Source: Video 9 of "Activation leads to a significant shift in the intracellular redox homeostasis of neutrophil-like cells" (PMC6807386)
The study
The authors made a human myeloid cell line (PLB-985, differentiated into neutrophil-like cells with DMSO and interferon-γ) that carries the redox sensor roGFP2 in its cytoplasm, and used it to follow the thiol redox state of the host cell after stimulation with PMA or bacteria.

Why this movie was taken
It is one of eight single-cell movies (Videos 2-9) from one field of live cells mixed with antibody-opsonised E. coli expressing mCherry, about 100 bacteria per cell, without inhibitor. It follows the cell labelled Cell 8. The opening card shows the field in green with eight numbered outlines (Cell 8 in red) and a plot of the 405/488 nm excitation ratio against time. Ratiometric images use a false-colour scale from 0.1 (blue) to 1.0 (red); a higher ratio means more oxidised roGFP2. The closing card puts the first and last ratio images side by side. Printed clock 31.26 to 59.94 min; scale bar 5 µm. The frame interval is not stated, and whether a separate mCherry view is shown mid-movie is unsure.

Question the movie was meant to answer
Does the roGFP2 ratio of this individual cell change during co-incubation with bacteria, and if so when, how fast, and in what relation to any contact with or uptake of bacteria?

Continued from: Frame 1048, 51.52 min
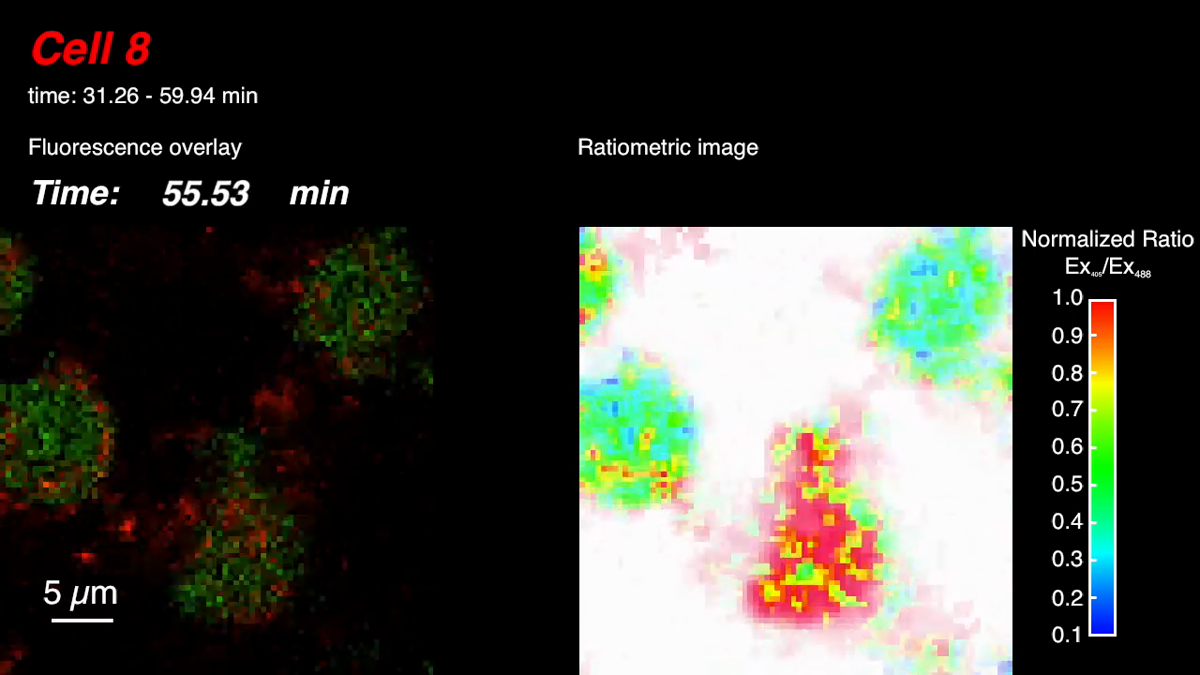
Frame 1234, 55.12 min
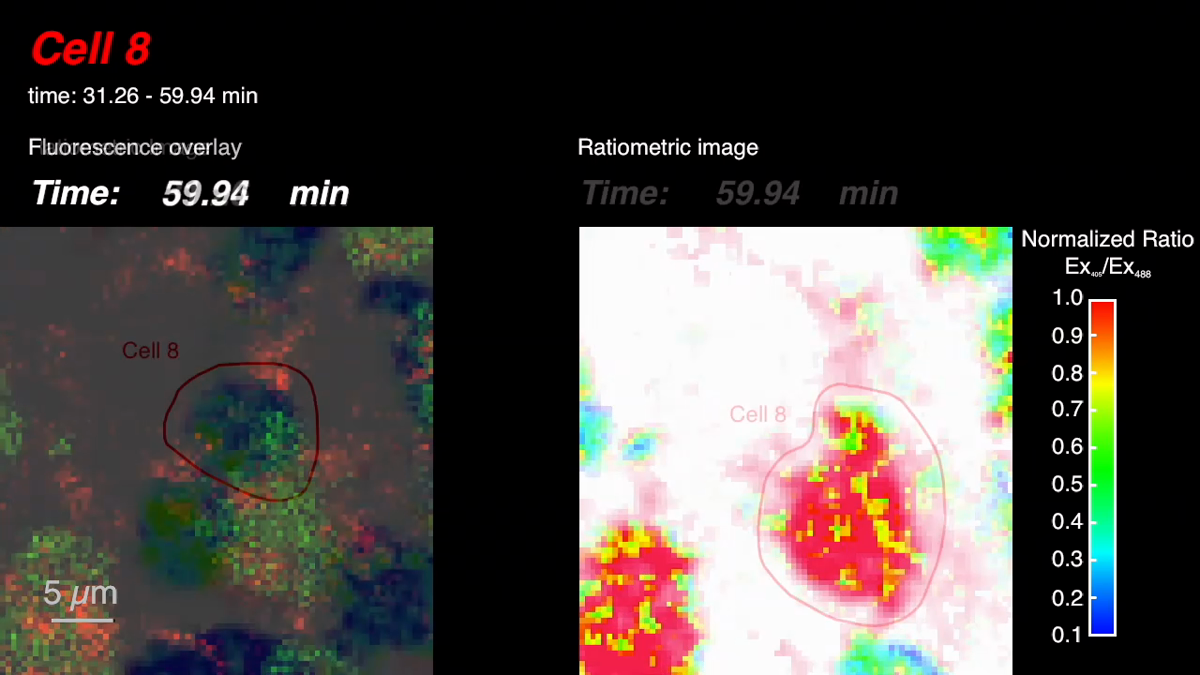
Cell 8 ends the recording with its cytosolic roGFP2 still at the oxidised ceiling from 55.5 to 59.9 min by the clock: the cell averages about 0.92, and more than half of it sits at the top of the scale. With no visible recovery for about 10 min, reduction is not regaining control, but a saturated sensor still cannot separate continued oxidant supply from depleted NADPH or impaired reductase.

The cytoskeleton keeps working: Cell 8 elongates to about 18 µm, rounds up at 57.4-58.4 min, then by 59.1 min pushes a narrow lobe toward a bright mCherry cluster and holds it to the end. The lobe could be reaching for bacteria, though it may only be ordinary protrusion. mCherry spots persist within its profile, so uptake remains likely but unproven.

A second strongly oxidised cell, also near the top of the scale, edges into view from about 57.8 min, while others remain near 0.3-0.5. Strong oxidation is therefore not unique to Cell 8, but varies between cells. The outlines now appearing belong to the closing comparison of first and last ratio images, not to new cell behaviour.

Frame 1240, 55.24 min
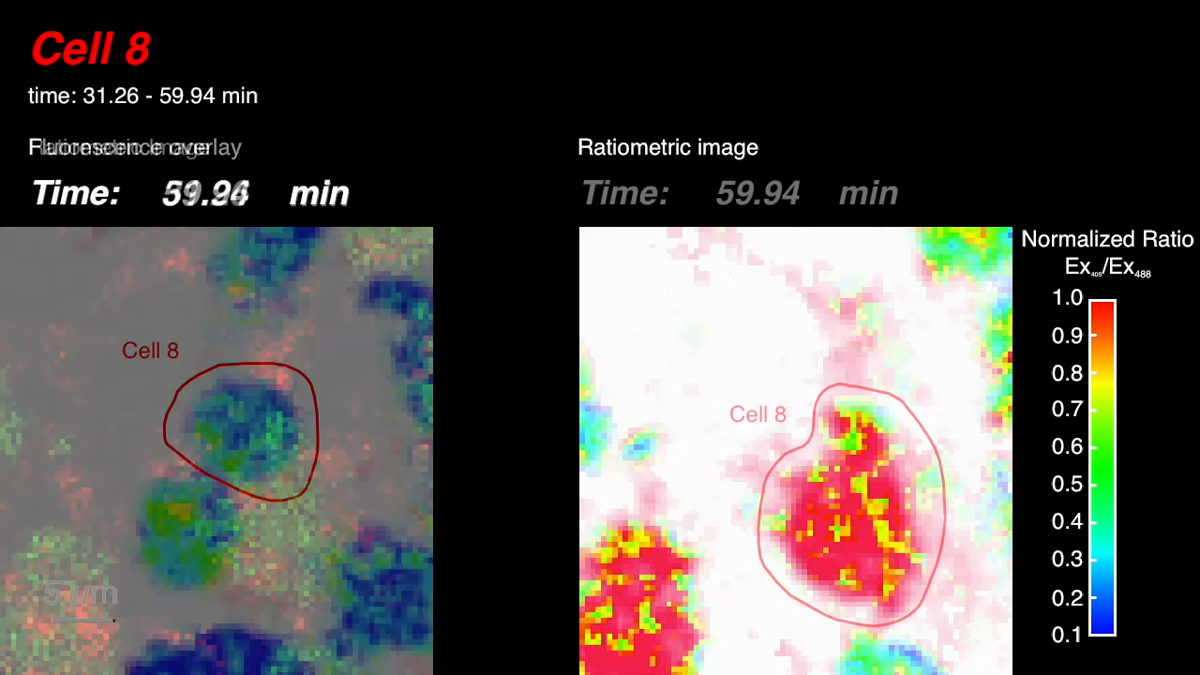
Cell 8 has not changed further: no biological time passes here, because the last fluorescence view is giving way to the 31.26 min ratio image beside the one from 59.94 min. The pairing shows the net outcome. Cell 8's cytosol goes from largely reduced, about 0.2-0.4, to nearly fully oxidised, about 0.95-1.0, in under 29 min. Oxidant supply has therefore overtaken glutathione- and NADPH-dependent reduction throughout the cell.

The same cell goes from a compact body about 8-9 µm wide to a lobed one about 16 µm long, displaced by roughly 8 µm. This net change fits the motility seen along the way and argues against early lysis, since it still retains its sensor.

The mCherry signal now overlying Cell 8's starting outline belongs to the end of the recording, so it says nothing about early contact. The comparison establishes oxidation during co-incubation, but not that uptake caused it.

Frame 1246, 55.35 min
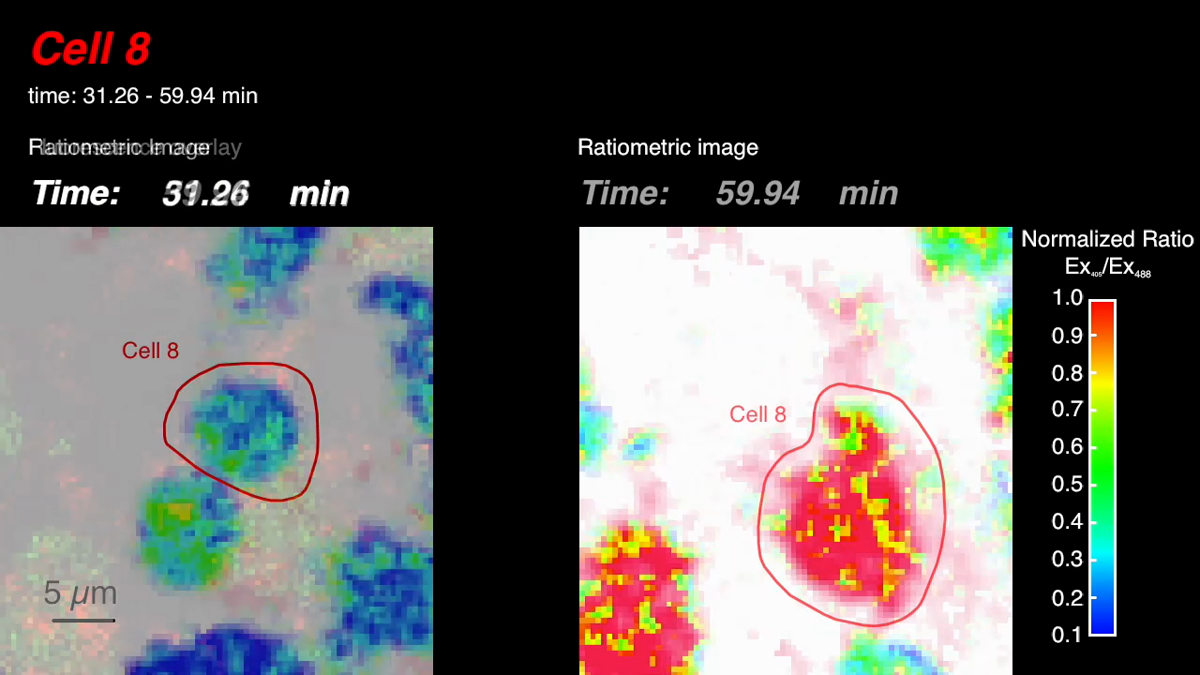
Cell 8 has not changed: no biological time passes here, and the 31.26 min ratio image is simply becoming clearer beside the one from 59.94 min. The clearer view bears on how its early oxidation was distributed. At the start the flank facing the more oxidised lower neighbour reads about 0.35-0.4, while the far side is near 0.22. A freely diffusing sensor should not sustain such a difference, so blurred light from the neighbour or local background is more likely than oxidant entering on that side.

At the end most of Cell 8 reads about 0.95-1.0, while its narrow lobe includes values near 0.5-0.8. These probably reflect weak signal in a thin protrusion, since freely diffusing roGFP2 should not sustain a local reduced pool there.

Another cell near 0.95 and others around 0.2-0.5 again show that oxidation varies from cell to cell. Whether that oxidised cell is the original neighbour cannot be told from two snapshots.

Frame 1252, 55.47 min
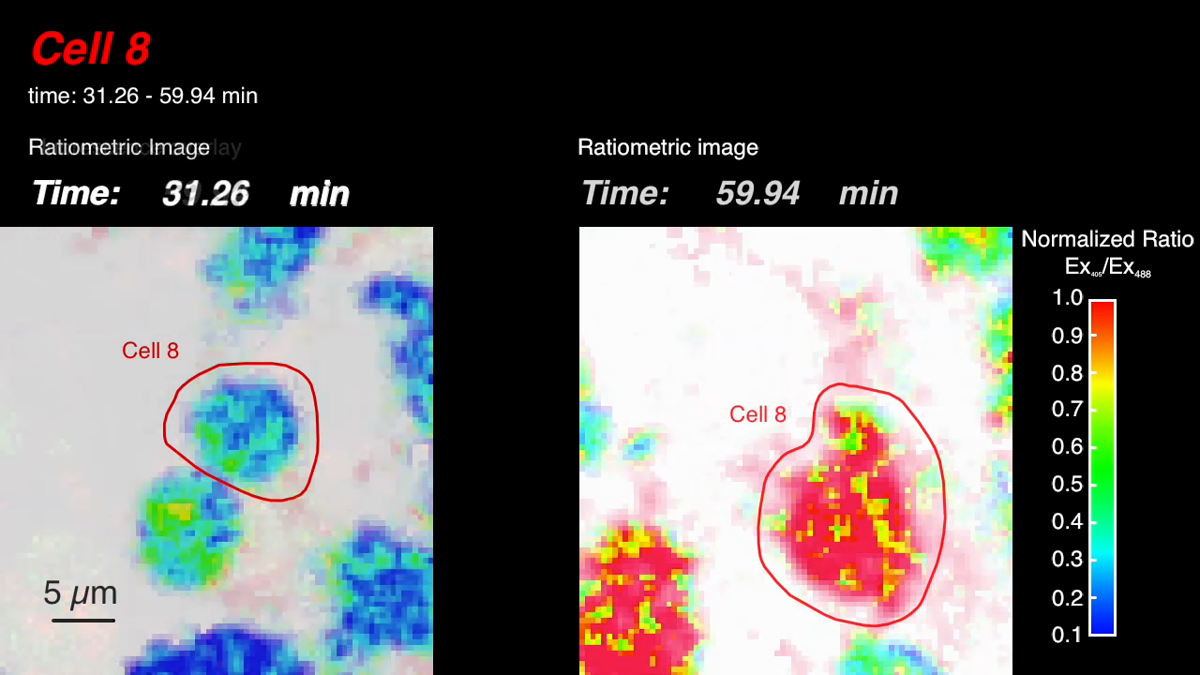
Cell 8 has not changed, since both images are fixed at 31.26 and 59.94 min and only the closing comparison is sharpening. As the late fluorescence view fades, the starting cytosol reads about 0.2-0.35 over most of the cell, so glutathione- and NADPH-dependent reduction was probably still holding most roGFP2 in its dithiol form.

The highest starting values, about 0.45-0.5, lie on the flank nearest the more oxidised neighbour, with little above 0.35 on the far side. A cytosolic sensor should mix within seconds, so this asymmetry is still more likely blurred light or local background than oxidant entering from the neighbour.

Faint high-ratio patches lie in the spaces beside Cell 8 at the start and border more of it at the end. Both panels are ratio images without an mCherry layer once the fade completes, so these patches are not direct evidence of bacteria, and two snapshots cannot show uptake or cause.

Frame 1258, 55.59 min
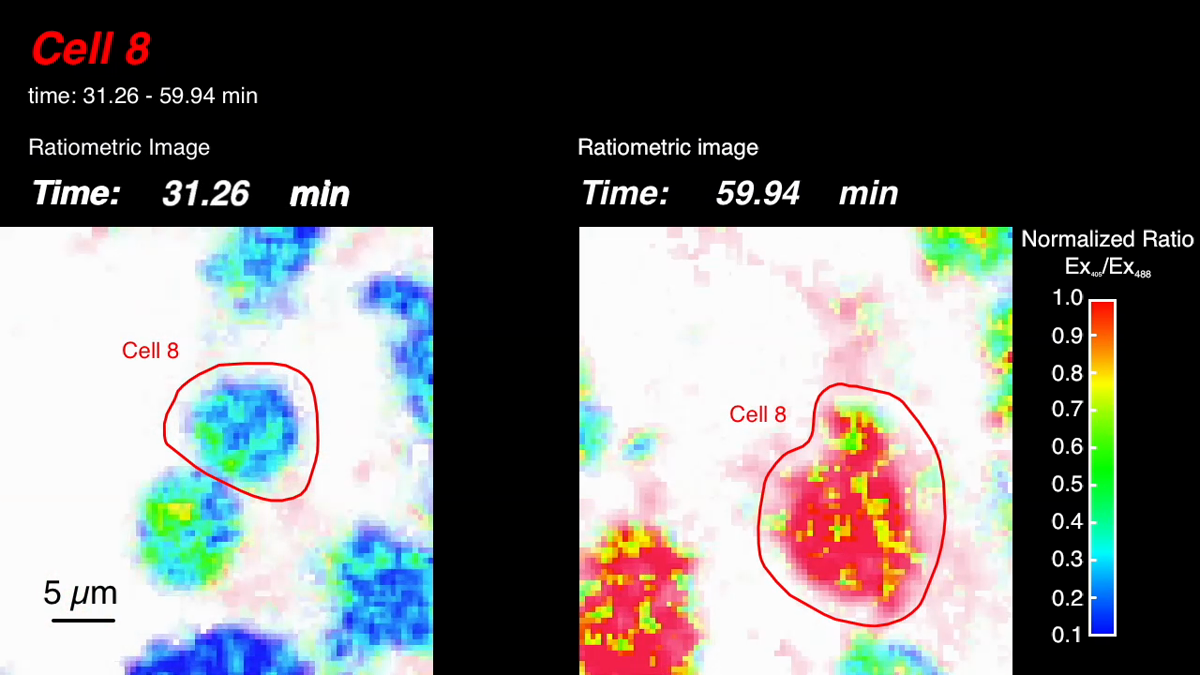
Cell 8 has not changed, because both images are fixed at 31.26 and 59.94 min. With the late fluorescence view now gone, the starting image confirms a largely reduced cytosol, about 0.2-0.35 over most of the cell, with a few values near 0.45-0.5 toward the lower neighbour. The net rise to about 0.95-1.0 therefore stands.

Cell 8's faint rim follows its own ratio: low at the start, high at the end. Much of the end-point border is therefore probably dim, oxidised roGFP2 at the cell's thin or blurred edge. The faint high-ratio patches between cells are different: at the end several of them, including one beyond the tip of the lobe, lie where the last fluorescence view showed mCherry clusters. Bacteria, or background they give under 405 nm excitation, probably produce part of this signal, and sensor-bearing debris may add to it. These two images thus support oxidation, but evidence for contact or uptake must come from the fluorescence views.

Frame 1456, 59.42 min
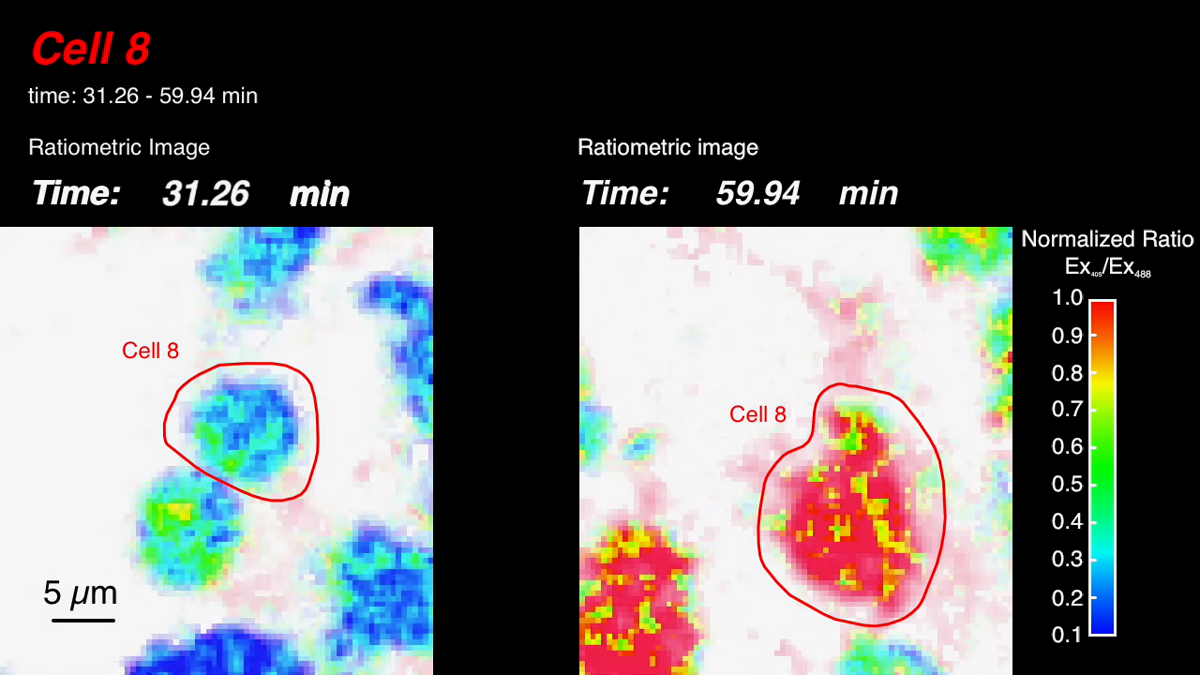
Cell 8 has not changed, because this is still the closing pair of fixed images from 31.26 and 59.94 min, which only dims slightly. The steady pair adds no evidence of recovery or further oxidation.

Taken together, the recording shows Cell 8's cytosol starting largely reduced and oxidising in two steps: from about 33 to 36.5 min, then, after a pause near 0.5, fastest at about 39-41.5 min. It slows as it passes 0.75, reaches about 0.87 by 45 min and levels off near 50 min as few reduced sensors remain. The late plateau is therefore probably sensor saturation at least in part, and cannot show whether NOX2-derived oxidants are still arriving.

In the final image, a connected streak of values near 0.7-0.8 runs along one side of Cell 8's body. It could be noise or a local optical effect such as an organelle excluding the sensor; a lasting reduced pool is unlikely in a mixing cytosol. Bacterial contact accompanied the rise, but uptake and cause remain unproven.

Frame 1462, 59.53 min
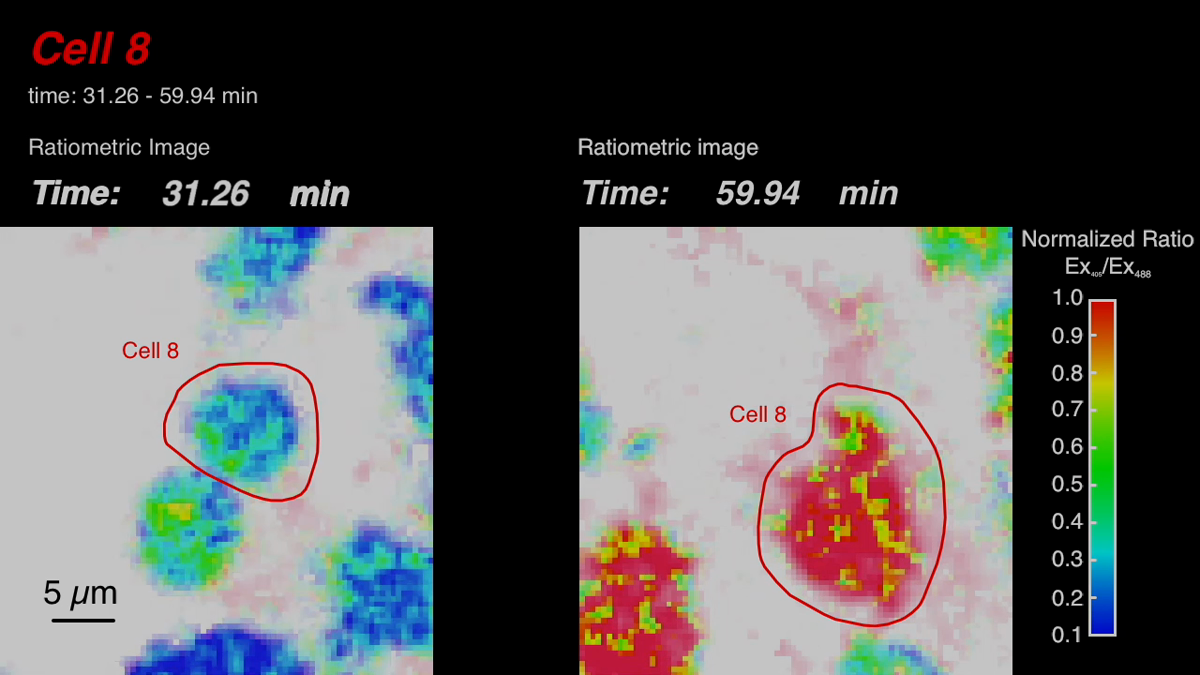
Cell 8 has not changed: the two images are still fixed at 31.26 and 59.94 min, and the closing card is only fading to black, so the dimming is not a fall in ratio or loss of sensor.

The final image adds one point about how far the oxidation reaches. A neighbour whose edge lies only about 2-3 µm below Cell 8 still reads roughly 0.25-0.45, while Cell 8 is near 0.95-1.0. A roGFP2-bearing object about 3 µm long, perhaps a cell fragment or the tip of a process, also stays near 0.2-0.35 close to the other strongly oxidised cell. Hydrogen peroxide can spread between cells, so this sharp contrast suggests that oxidation depends mainly on each cell's own NOX2 activity and reducing capacity. One snapshot cannot exclude a delayed response in that neighbour, and it does not show what triggered Cell 8.

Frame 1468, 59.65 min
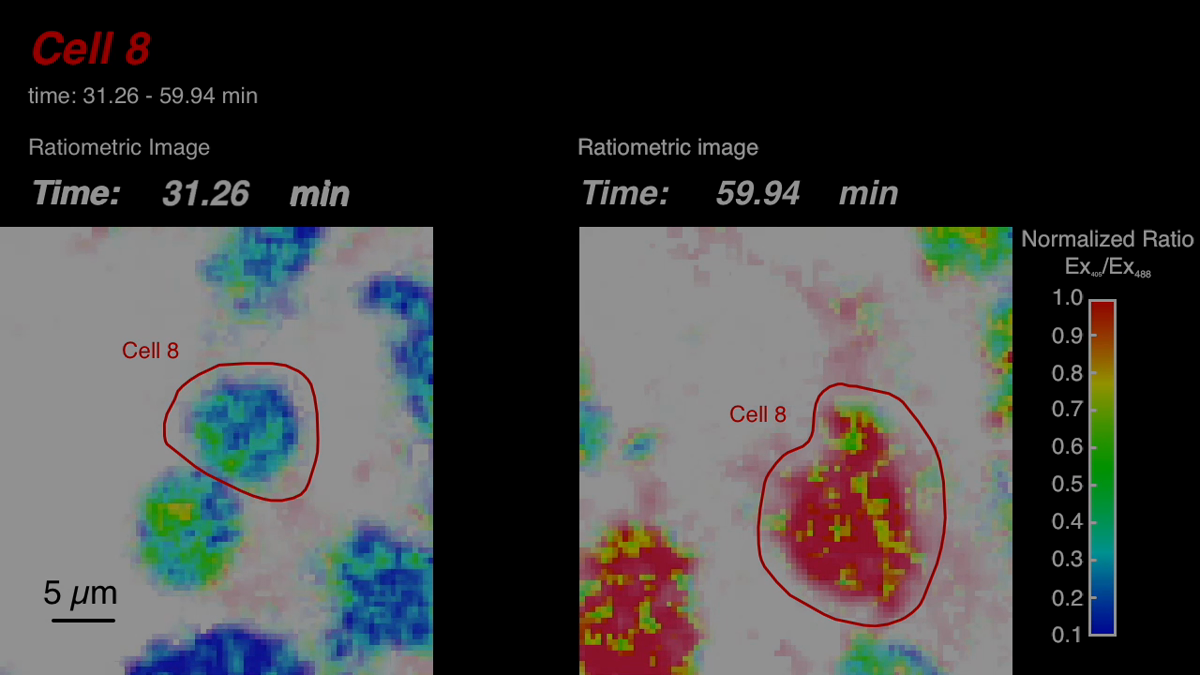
Cell 8 has not changed: both images are still fixed at 31.26 and 59.94 min, and the whole card, scale included, darkens together, so the fade does not report re-reduction or sensor loss.

The other strongly oxidised cell helps interpret the lower-ratio pixels in Cell 8. It carries similar scattered pixels near 0.7-0.8 inside an otherwise 0.95-1.0 cytosol, and more of them along its upper edge, much as Cell 8 does in its narrow lobe. This favours noise and weak signal at thin margins over a reduced pool or structure peculiar to Cell 8, although organelles that exclude the sensor could contribute in both cells.

Cell 8's cytosol therefore ends almost uniformly oxidised. The pair still cannot show whether a phagocytosed bacterium, surface contact or a soluble oxidant started the change.

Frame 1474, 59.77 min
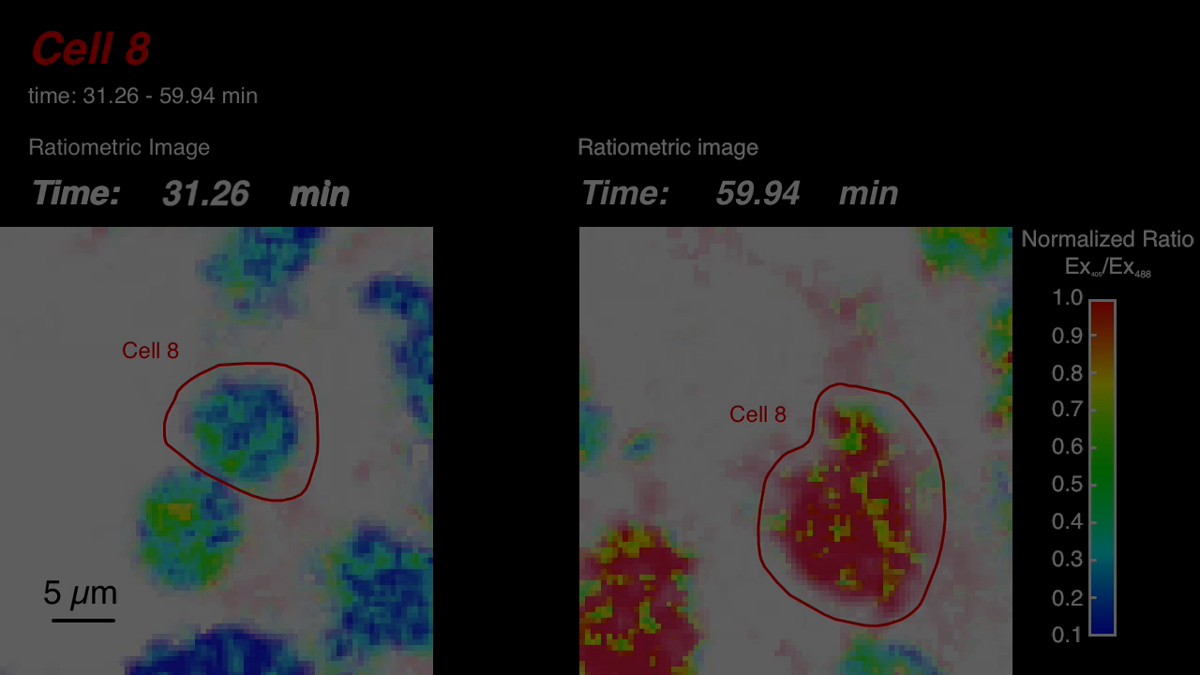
Cell 8 has not changed: the two images remain fixed at 31.26 and 59.94 min and the closing card only fades further, so the darkening reports neither re-reduction nor loss of roGFP2. The pair adds no new timing or contact evidence.

The conclusion therefore stands. Cell 8's cytosol moves from about 0.2-0.35 to about 0.95-1.0, so oxidant supply has overtaken glutathione- and NADPH-dependent reduction, while the cell keeps its sensor and ends with a lobed shape. NOX2 is the probable oxidant source, but without an inhibitor this movie cannot test that, and bacterial uptake remains likely rather than shown.

